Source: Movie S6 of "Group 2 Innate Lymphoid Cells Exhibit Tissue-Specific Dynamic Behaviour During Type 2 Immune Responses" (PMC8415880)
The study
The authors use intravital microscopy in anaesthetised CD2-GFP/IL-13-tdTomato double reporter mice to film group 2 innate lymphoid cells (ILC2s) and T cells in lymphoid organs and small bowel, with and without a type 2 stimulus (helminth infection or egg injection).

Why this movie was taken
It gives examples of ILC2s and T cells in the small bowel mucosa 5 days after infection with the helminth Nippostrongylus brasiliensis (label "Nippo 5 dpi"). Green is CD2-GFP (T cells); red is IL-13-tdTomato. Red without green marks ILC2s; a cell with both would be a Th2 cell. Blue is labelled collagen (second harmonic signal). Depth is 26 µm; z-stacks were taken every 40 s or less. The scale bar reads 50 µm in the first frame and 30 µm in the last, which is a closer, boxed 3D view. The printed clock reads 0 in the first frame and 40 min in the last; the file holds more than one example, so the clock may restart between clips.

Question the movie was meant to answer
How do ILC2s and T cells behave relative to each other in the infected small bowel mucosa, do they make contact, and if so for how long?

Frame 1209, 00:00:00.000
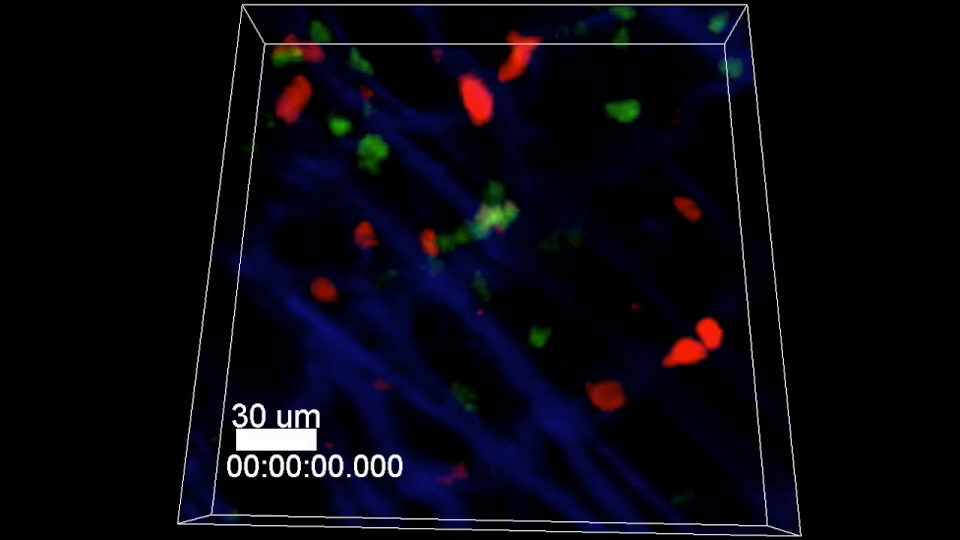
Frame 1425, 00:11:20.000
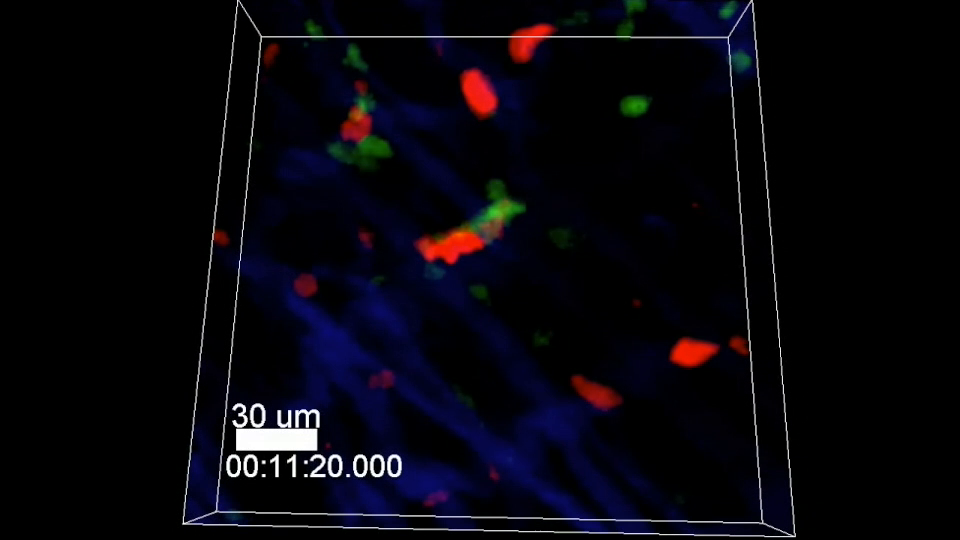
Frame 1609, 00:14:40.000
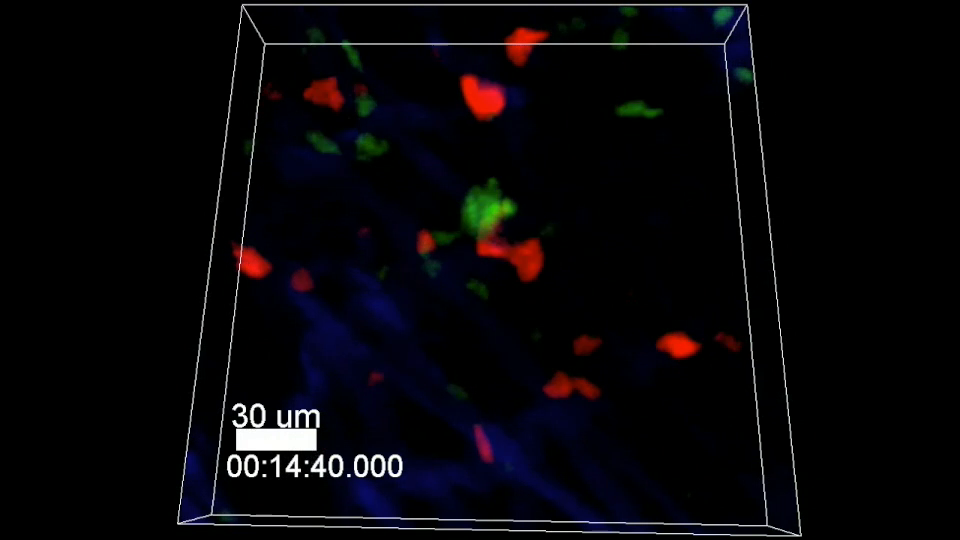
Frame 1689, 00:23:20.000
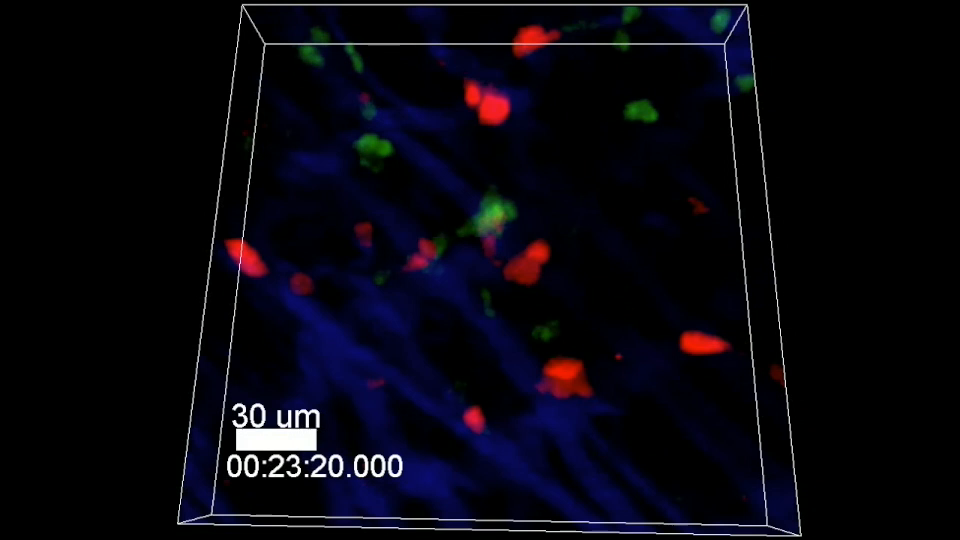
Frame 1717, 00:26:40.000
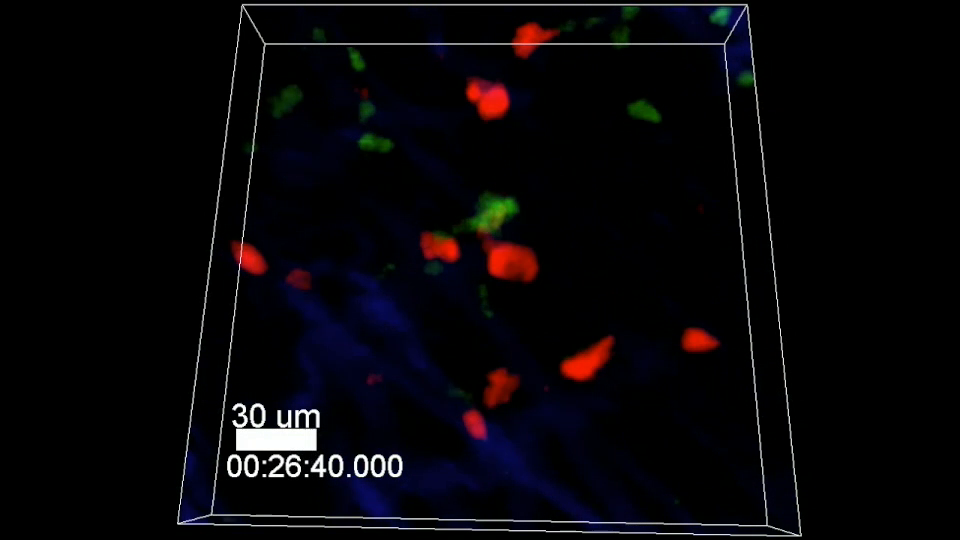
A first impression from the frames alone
A stationary CD2-GFP group acts like a hub that several ILC2s visit, leave and revisit. Seen: the CD2-GFP group holds its place for 40 min. An ILC2 joins the small ILC2 at its strand, passes the mass, stops close by and returns. A second body joins the small ILC2, splits off at about 31:20 and joins the first ILC2 by 36:00. By 40:00 more IL-13 signal sits beside the group than at 0. Inference: a local cue, such as a chemokine, an antigen-presenting cell, a vessel or a stromal niche, may gather both cell types, so the T cells need not be the attractant. Chance meetings along a collagen-bounded path also fit.

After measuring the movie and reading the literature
Gut immune cells gather near T cells; hub unproven
In a worm-infected mouse gut, two moving IL-13-producing innate cells appeared one after the other at the same spot beside an almost motionless T-cell group and ended side by side, but only one of them touched the group's main mass, and shuffled paths bring this few cells together about as often, so a hub is not shown.

Group 2 innate lymphoid cells (ILC2s) move through the worm-infected gut wall and sometimes touch T cells. The first reader proposed that a motionless T-cell group acts as a hub that several ILC2s visit, leave and revisit.

The tests that would settle this are mostly missing. The full field is shown only at clock 0, so arrival and return rates cannot be compared with matched sites, and nothing marks vessels, stroma or antigen-presenting cells. I also did not shuffle paths against T-cell sites specifically.

The main events are real, at one site. The GFP group stays within about 1.6 µm SD for 40 min without drift. Of five motile ILC2 tracks, two come to it. The first, A, appears beside a small resident ILC2, touches the mass in projection from 10:00 to 14:40, moves off by 9-13 µm, comes back to 1.9 µm at 28:00 and then stays 2-6 µm away. The second, B, appears beside the same small cell at about 24:00 and joins A at 34:00, never nearer than 8 µm to the mass while separable. So one of two arrivals touches the mass and one of two re-approaches: "several visit, leave and revisit" is too strong. Contact in depth is shown only at 11:20. The group also holds or overlies a dim IL-13 structure.

Evidence on chance is mixed. Shuffled paths gather as many cells in one disc in 56-91% of runs, and three extra visitors would have been noticed. Against this, IL-13 occupancy within 25 µm of the group is matched by only 0.7% of non-overlapping sites, and its rise by none; at 15 µm it is ordinary. The site was picked after viewing, and few cells move. In another field (Movie S5), three ILC2 tracks share a disc mostly away from labelled T cells, itself only P = 0.18, or 0.07 with dwell.

I favour chance along a short shared path (about 50%). A non-T-cell cue, T-cell attraction and ILC2-ILC2 attraction all remain open. That A and B appear at one place is seen; that they share a tissue path is inferred; the cause is untested.

The paper shows A's contact as one interaction in Fig. 5H; Fig. S4 shows other pairs. It does not describe the re-approach, B or a hub. The nearest other paper opened shows gut ILC3 motility shaped by chemokines and T cells. What is left as new is one unreplicated sequence of two cells.

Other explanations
(a) A local cue other than T cells (stroma, vessel, antigen-presenting cell, chemokine): about 22%. For: high 25 µm occupancy; a Video_5 gathering mostly away from GFP. Against: nothing stained; shuffled paths show no excess here; Video_5 excess only P = 0.18 (0.07 with dwell).
(b) T cells attract or retain ILC2s: about 12%. For: A touches the mass for about 5 min and then stays within 13 µm; the high-occupancy site does hold a T-cell group. Against: only 1 of 2 arrivals touches the mass; red and green occupancy do not track each other (clip 2 r = 0.08 and 0.20 over all sites, -0.10 and -0.25 over non-overlapping sites; Video_5 r = 0.05). These correlations include static cells and are weak evidence.
(c) ILC2-ILC2 attraction: about 12%. For: both arrivals sit beside the small ILC2, and B goes on to A; Video_5 cells also pair. Against: two cells; merging in projection is not proof of contact.
(d) Projection, saturation or segmentation artefact: about 4%. For: contact depth not tested after 11:20. Against: large bright continuous bodies, no drift, contact holds on rotation at 11:20.

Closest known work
PMC8415880 (source, opened): same event, shown as a single ILC2-T cell contact. Left as new: A's re-approach and B's arrival at the same site, one instance.
PMC9477741 (opened, passages), nearest other paper: intravital imaging of gut ILC3s; chemokine blockade slows patrolling, T-cell transfer reduces exploration, ILC3s cluster in isolated lymphoid follicles. Same: gut ILC motility depends on T cells and chemokines. Differs: ILC3s; no repeat visits to a T-cell group in the passages read.
PMC8060991 (opened, passages): review of ILC2 niches and cell contacts, including skin live imaging of ILC2-mast cell interaction. Differs: no live gut revisits in the passages read.
PMC4148706 (not opened, abstract): MHCII-dependent ILC2-T cell dialogue in N. brasiliensis infection.
PMC10026507 (not opened, abstract): perivascular ILC2 niches.

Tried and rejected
Drift: rejected (at most 0.6 px). Paused and rotated frames: excluded from timing. Occupancy map: favours the site at 25 µm, not at 15 µm; not accepted as proof because of post-hoc choice and autocorrelation, but kept as evidence against chance. Shuffled paths: no excess; positive control works. Video_5 gathering: suggestive only, P = 0.18 or 0.07. Colour shift as depth evidence: weak. Not run: shuffle restricted to T-cell sites; full-field tracking; Video_1 analysis.

